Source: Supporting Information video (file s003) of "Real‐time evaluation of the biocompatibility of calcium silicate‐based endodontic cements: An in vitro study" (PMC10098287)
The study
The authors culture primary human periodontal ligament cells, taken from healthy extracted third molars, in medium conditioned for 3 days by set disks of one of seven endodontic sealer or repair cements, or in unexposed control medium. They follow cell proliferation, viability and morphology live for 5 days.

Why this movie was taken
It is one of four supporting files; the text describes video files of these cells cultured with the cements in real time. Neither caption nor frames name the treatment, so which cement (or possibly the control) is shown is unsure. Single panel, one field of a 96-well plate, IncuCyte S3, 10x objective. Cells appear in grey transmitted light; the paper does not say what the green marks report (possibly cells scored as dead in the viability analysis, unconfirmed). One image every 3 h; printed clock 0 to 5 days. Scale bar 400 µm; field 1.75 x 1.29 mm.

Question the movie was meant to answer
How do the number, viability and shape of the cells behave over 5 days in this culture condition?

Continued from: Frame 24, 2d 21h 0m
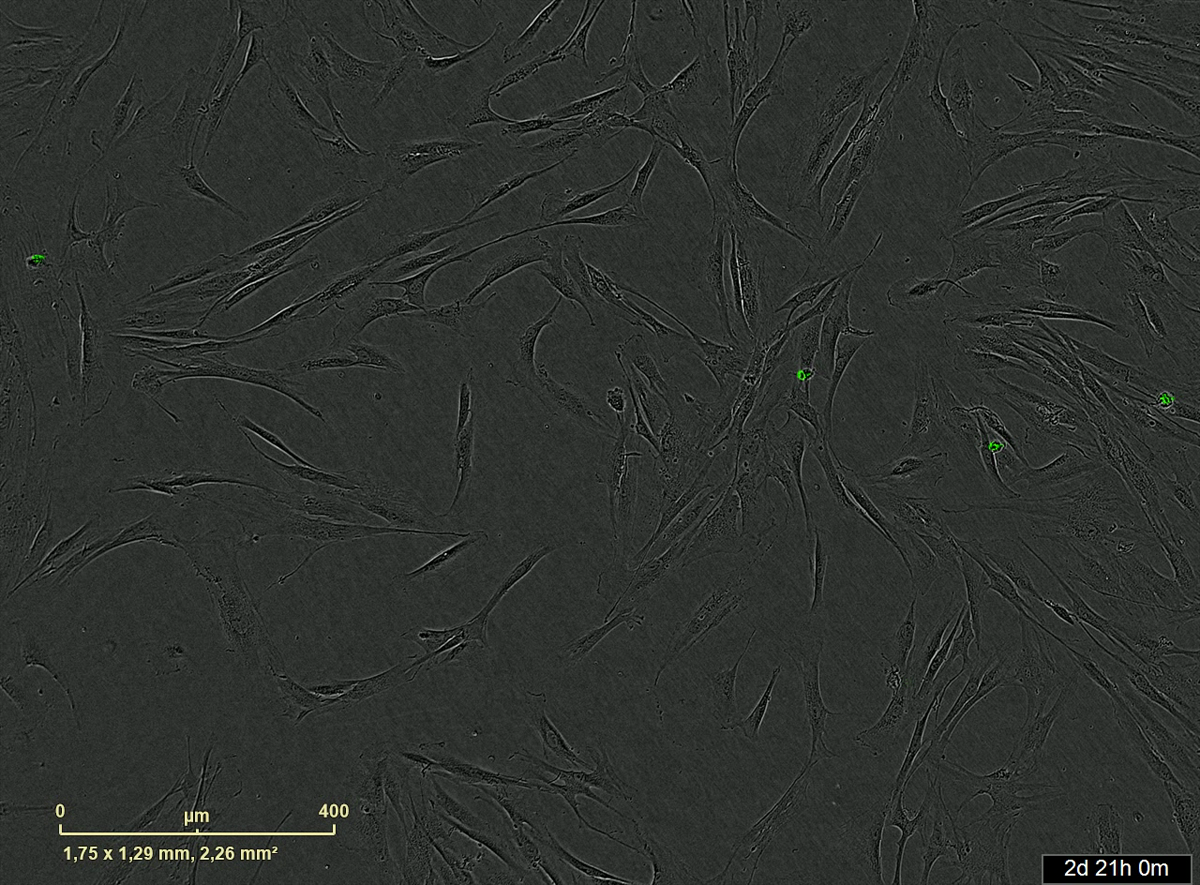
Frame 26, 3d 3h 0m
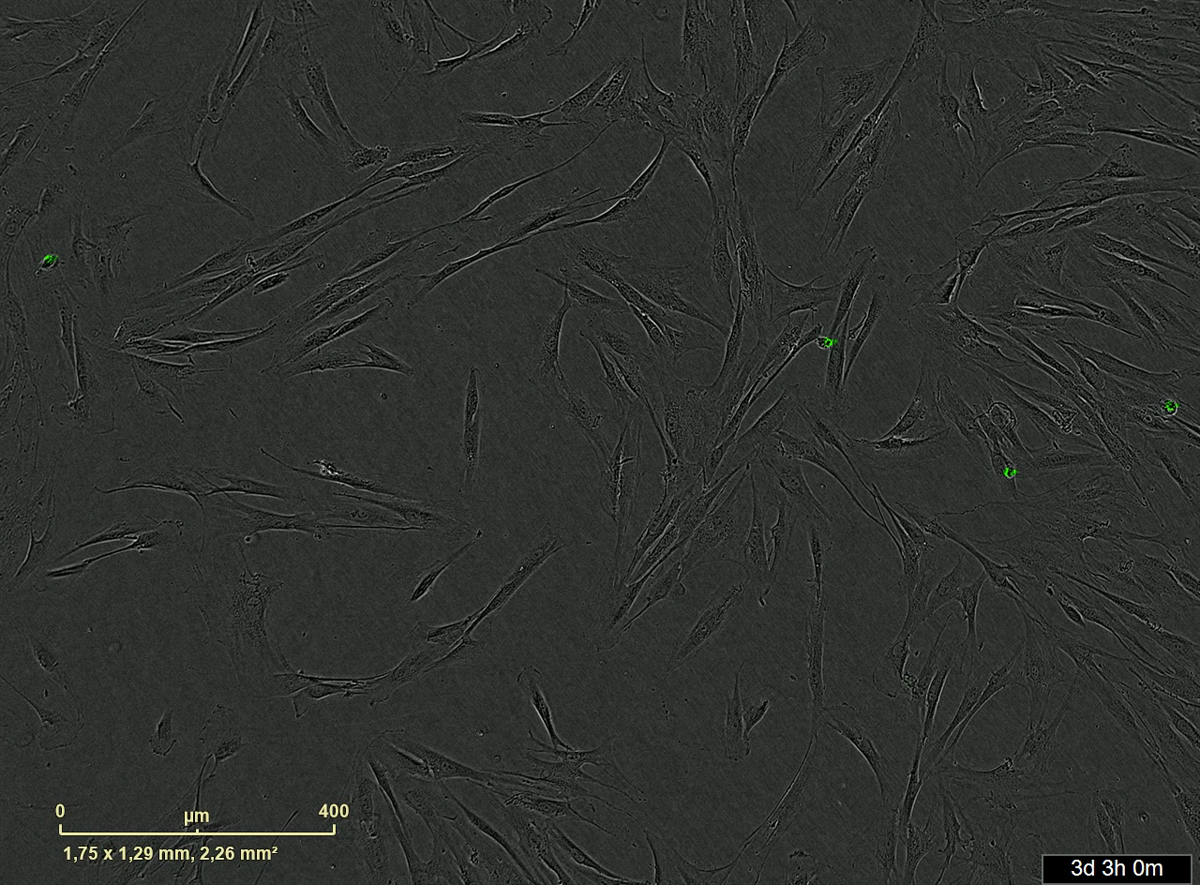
The periodontal ligament cells keep rounding and re-spreading, and one sequence fits continued slow division. The compact central body is gone by 3d 0h without becoming marked, and two slender cells lie side by side in its place, probably daughters; this weakens my suggestion of injury there, though one cell re-spreading among neighbours, or detachment, is possible. At lower left, a compact, granular cell at 3d 0h pushes out a fan-shaped front by 3d 3h. The small cell near it was already present as a flat cell and has drawn in behind a similar fan, so these look like two migrating cells changing shape rather than daughters.

Below the upper-right bundle, the ruffled cell contracts by 3d 0h, then elongated cells link that bundle to the right-hand group by 3d 3h. The left-centre stream, which I called durable, now loosens into staggered cells, so sharing load does not make it permanent.

No clear fifth mark appears. Two marked bodies shift by about 40–60 µm beside mobile neighbours, consistent with passive dragging. The right-hand granular clump remains unmarked, and a bright, granular cell appears in the left-of-centre group at 3d 3h; early injury or division remain possible.

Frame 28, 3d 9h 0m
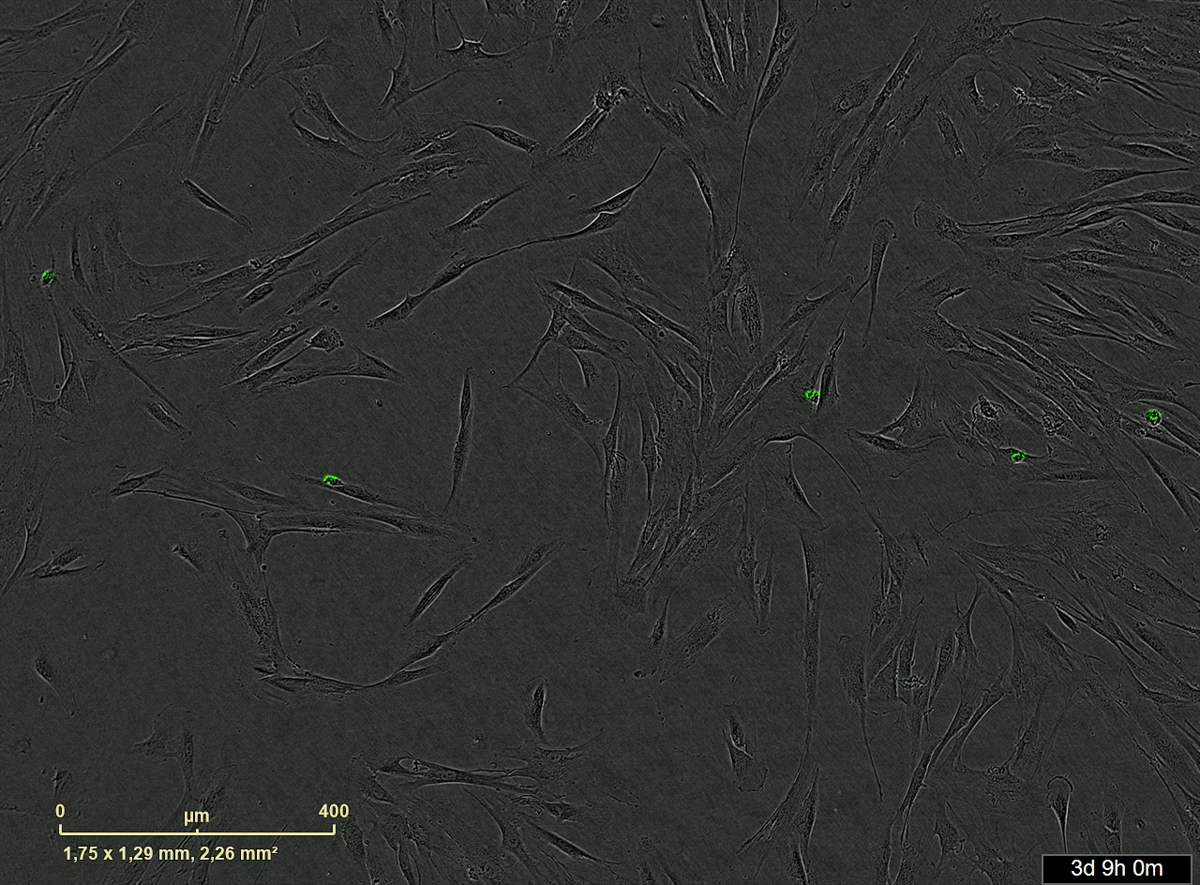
A fifth periodontal ligament cell has probably been injured: the bright, granular cell in the left-of-centre group gains the mark by 3d 6h and keeps it, which weakens the division reading. If the mark reports death, membrane failure came within about 3 h of the granular change becoming visible. Adjacent spindles stay stretched, so damage remains local.

The diagonal stream parts from the central bundle by 3d 6h, leaving shorter, separate cells and a bent cell with a long tail. Probably contraction outpaced adhesion. The link below the upper-right bundle also opens by 3d 6h, and the freed end advances a broad, ruffled front, as actin-driven protrusion would produce. One slender cell moves away from the marked junction body and acquires a broad front and tapered rear, so polarity and motility persist.

The right-hand clump remains unmarked. A looped cell beside it condenses by 3d 9h, and new bright, granular bodies appear in the upper centre and upper right; their fates are unknown. Density changes little.

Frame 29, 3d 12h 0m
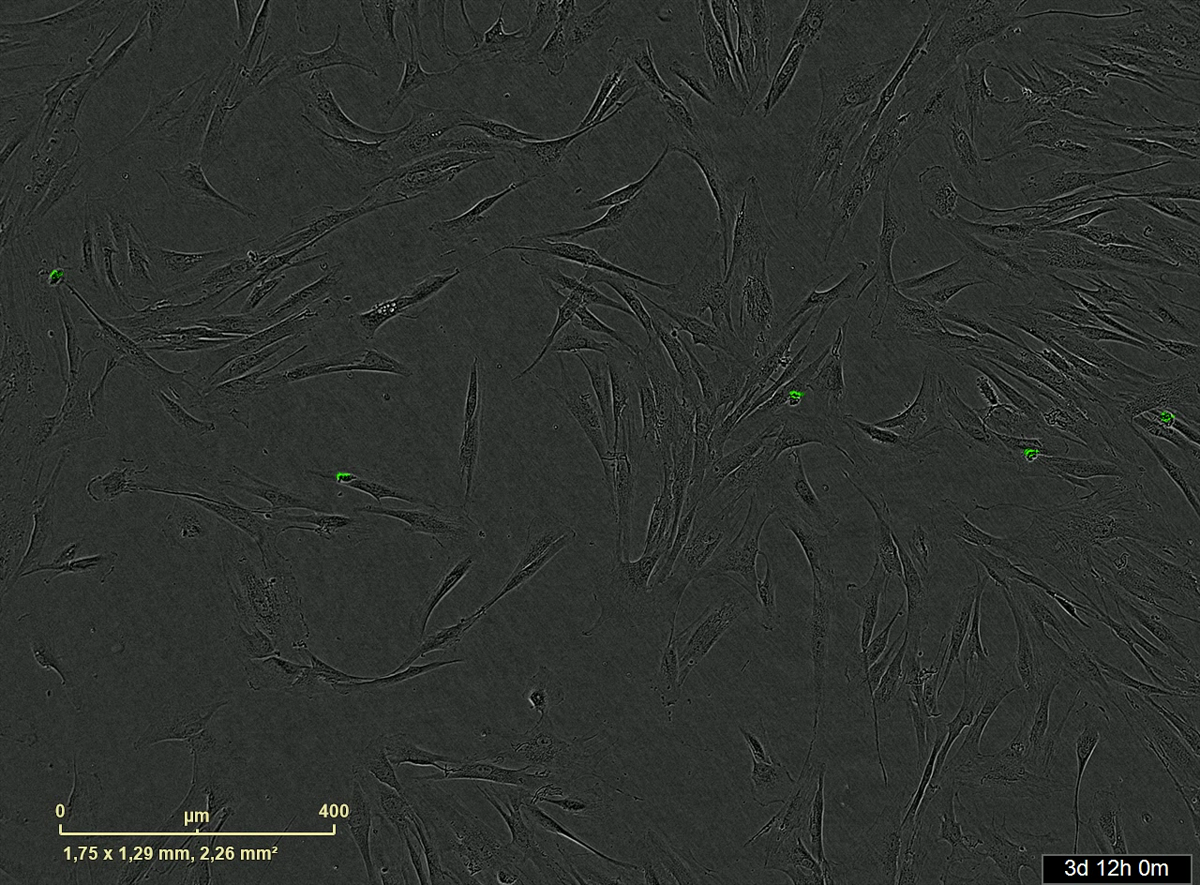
The periodontal ligament cells are rebuilding contacts, with polarity switching as they meet. Below the upper-right bundle, the slender cell with a broad front and tapered rear loses that shape and now stretches between this bundle and the right-hand group; contact has probably stabilised its adhesions at both ends. The freed cell nearby keeps its broad, ruffled front and trailing process, so actin-driven protrusion continues.

The bright body in the upper centre gives way to several slender, unmarked cells that join an arc with the cells to their left. Division or re-spreading fits better than injury there. The condensed cell in the right-hand group becomes an elongated, granular body with branched processes, while the older clump persists; neither is marked.

Left of centre, a chain has parted, and the cell at its freed end now contains bright granules, possibly early injury. Another cell at lower centre has become compact. The same five marks persist, and most cells remain stretched, with little change in density.

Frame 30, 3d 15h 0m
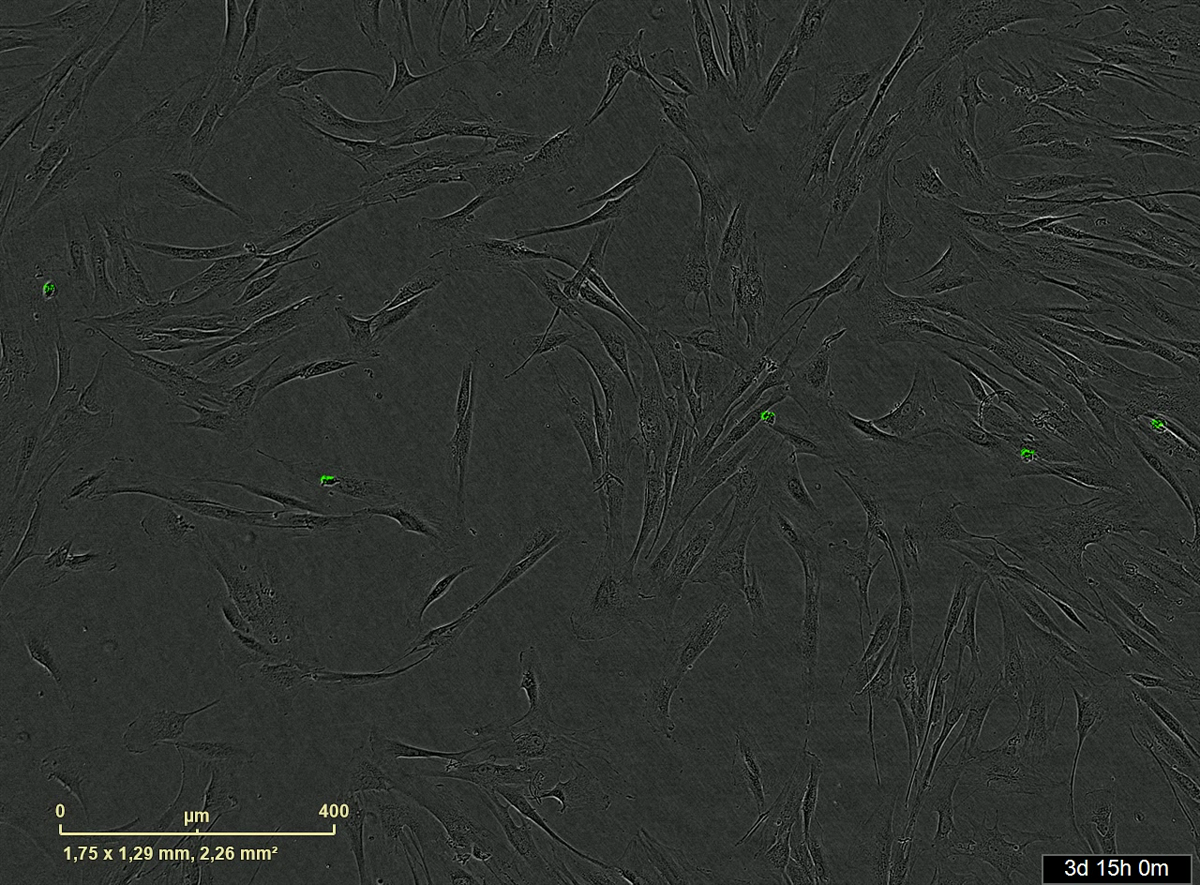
The periodontal ligament cells continue to recover from compact states without new labelling, so at this stage compaction or granularity is a poor predictor of death. In the right-hand group, the condensed, branched body gives way to slender, diverging, unmarked cells beside a residual beaded, curved strand; division with re-adhesion probably fits best, though one cell re-spreading among neighbours is possible. The compact lower-centre cell has re-extended a process. Left of centre, the bright granules are gone and two unmarked, spread cells lie there, so my suggestion of injury weakens.

The freed cell below the upper-right bundle loses its broad ruffled front and becomes smaller and angular, so its protrusion was transient. At far left, a cell's long tail withdraws from the marked body, probably by rear retraction. The junction body shifts about 45 µm toward the central stream, again consistent with dragging.

The same five marks persist. The older right-hand clump stays unmarked, and a granular body beside the junction is now brighter, with its fate unknown. Density changes little.

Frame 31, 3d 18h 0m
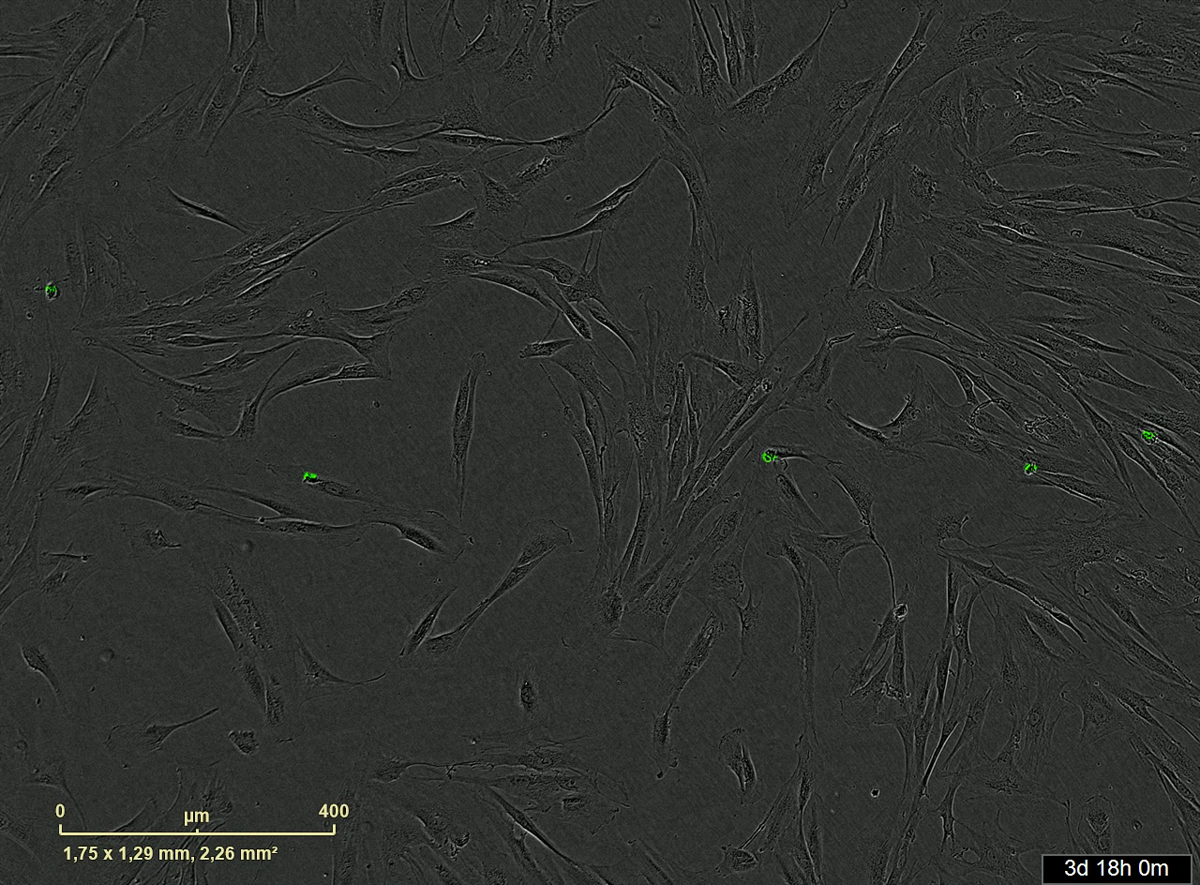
The periodontal ligament cells break some links and make others, so the network changes shape without a visible gain in density. In the lower left, the long curved chain parts, leaving a tapered cell with a trailing process and a separate stretched pair; probably contraction exceeded adhesion. Left of centre, cells close the recent break and re-form a nearly continuous stream. Right of the centre, the cell that bridged from the top of the diagonal stream lets go, shortens and stands upright, apparently flank to flank with the cell that crosses below the upper-right bundle; rear retraction followed by contact guidance would produce this. The short cell beside the stream now stretches from it almost to the right-hand group. The smaller, angular cell stays where it was, granular and unmarked.

The junction body moves about 50 µm out of the diagonal stream and now sits at the tip of a slender, unmarked cell. This supports dragging by living neighbours, though no longer toward the central stream.

The same five marks persist. The older clump remains unmarked, and a new small, bright, unmarked body lies at the end of a long process right of centre; mitosis, injury or cell debris are possible.

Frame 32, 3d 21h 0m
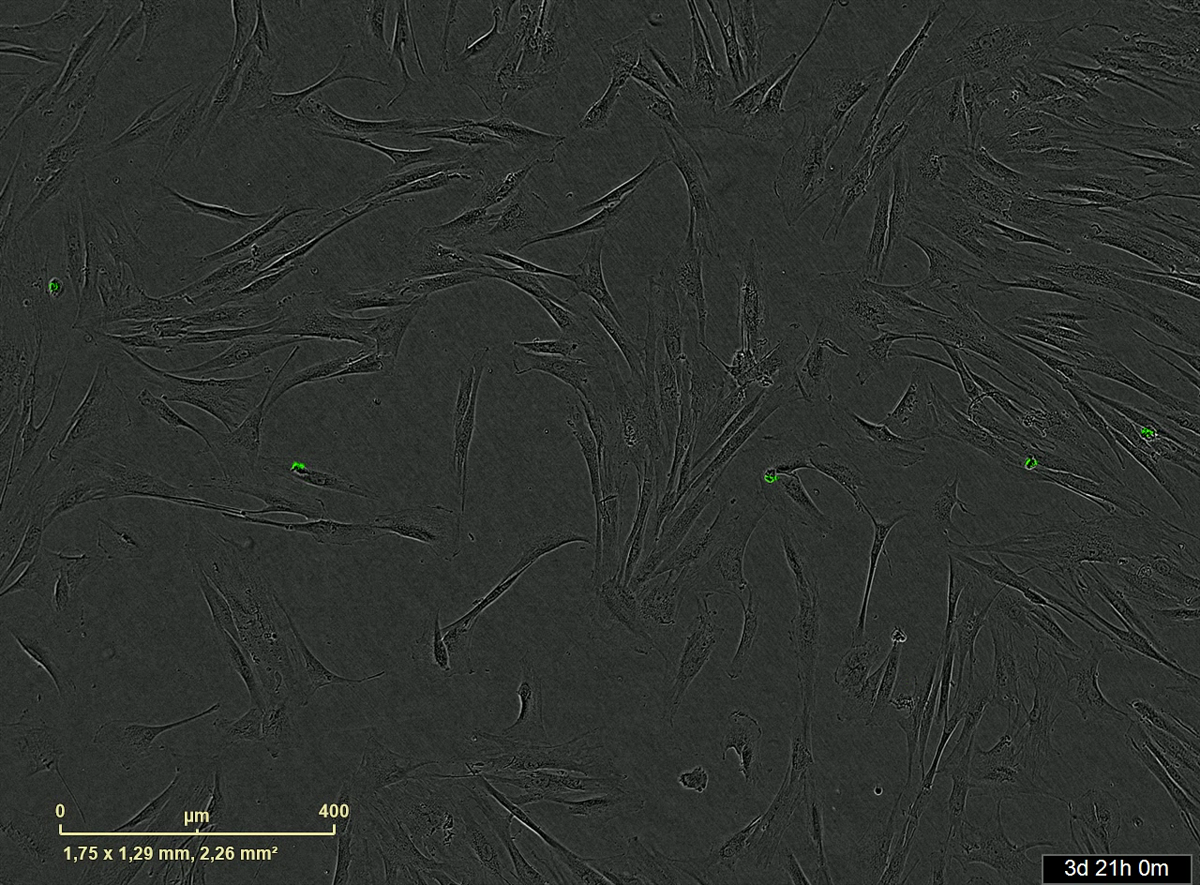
The periodontal ligament cells are pulling their central connections apart while making new contacts at the edges. The top of the diagonal stream separates from the cell to its right, and a ruffled, granular mass gathers there beneath the upright granular cell. Rapid retraction probably produced it, as contractile cells recoil when adhesions fail; early injury or division preparation remain possible, and it is unmarked. The upper-centre arc also opens. Meanwhile, the stretched cell toward lower left replaces its broad front with a narrow tip that nears the central bundle.

The marked junction body moves about 35 µm farther from the stream and now sits where two slender cells converge, again suggesting passive carriage. The small bright body right of centre has parted from the long process and lies at another cell's tip, still unmarked; this favours clinging debris over mitosis. A newly compact cell appears in the lower centre, fate unknown.

The same five marks persist, and density changes little.

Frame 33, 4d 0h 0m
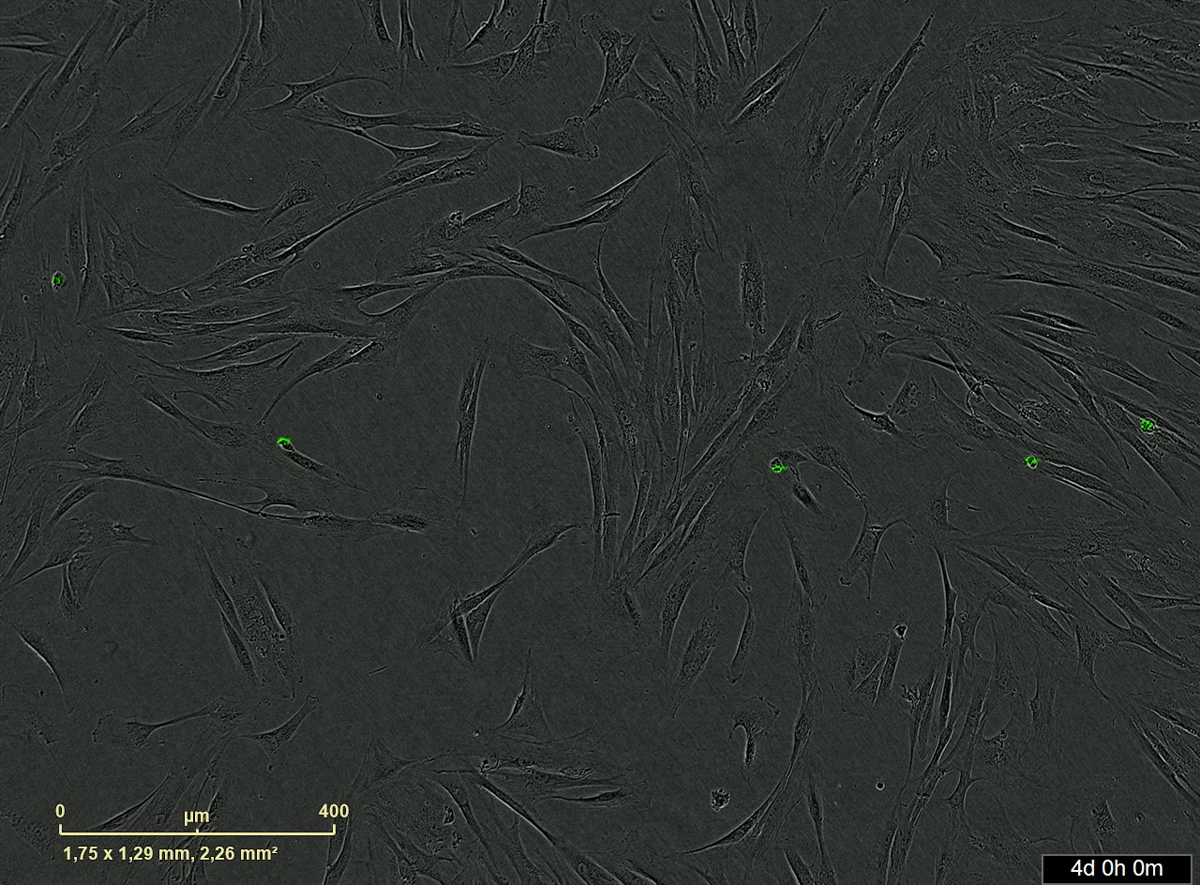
The periodontal ligament cells are restoring central connections they had just lost, so the network keeps recycling its links. The upper-centre arc closes into a smooth curve running into the central bundle, and the gap-edge cells beneath it flatten onto the bundle's flank. Probably renewed protrusion and contact guidance rebuilt the path, with shared tension smoothing it.

The ruffled mass atop the diagonal stream is gone, and elongated, unmarked cells now extend there toward the upper right; re-spreading fits better than the injury I considered. The newly compact lower-centre cell has not re-spread: it is now smaller, round and coarsely granular, about 45 µm from where it was, still unmarked; early injury or mitosis are possible. The cell beside it keeps a broad, fan-shaped front on a narrow body, so it remains polarised and motile.

The left-of-centre marked body moves about 40 µm at the tip of a slender, unmarked cell that travels with it, probably a living neighbour carrying remains. The same five marks persist, and density changes little.

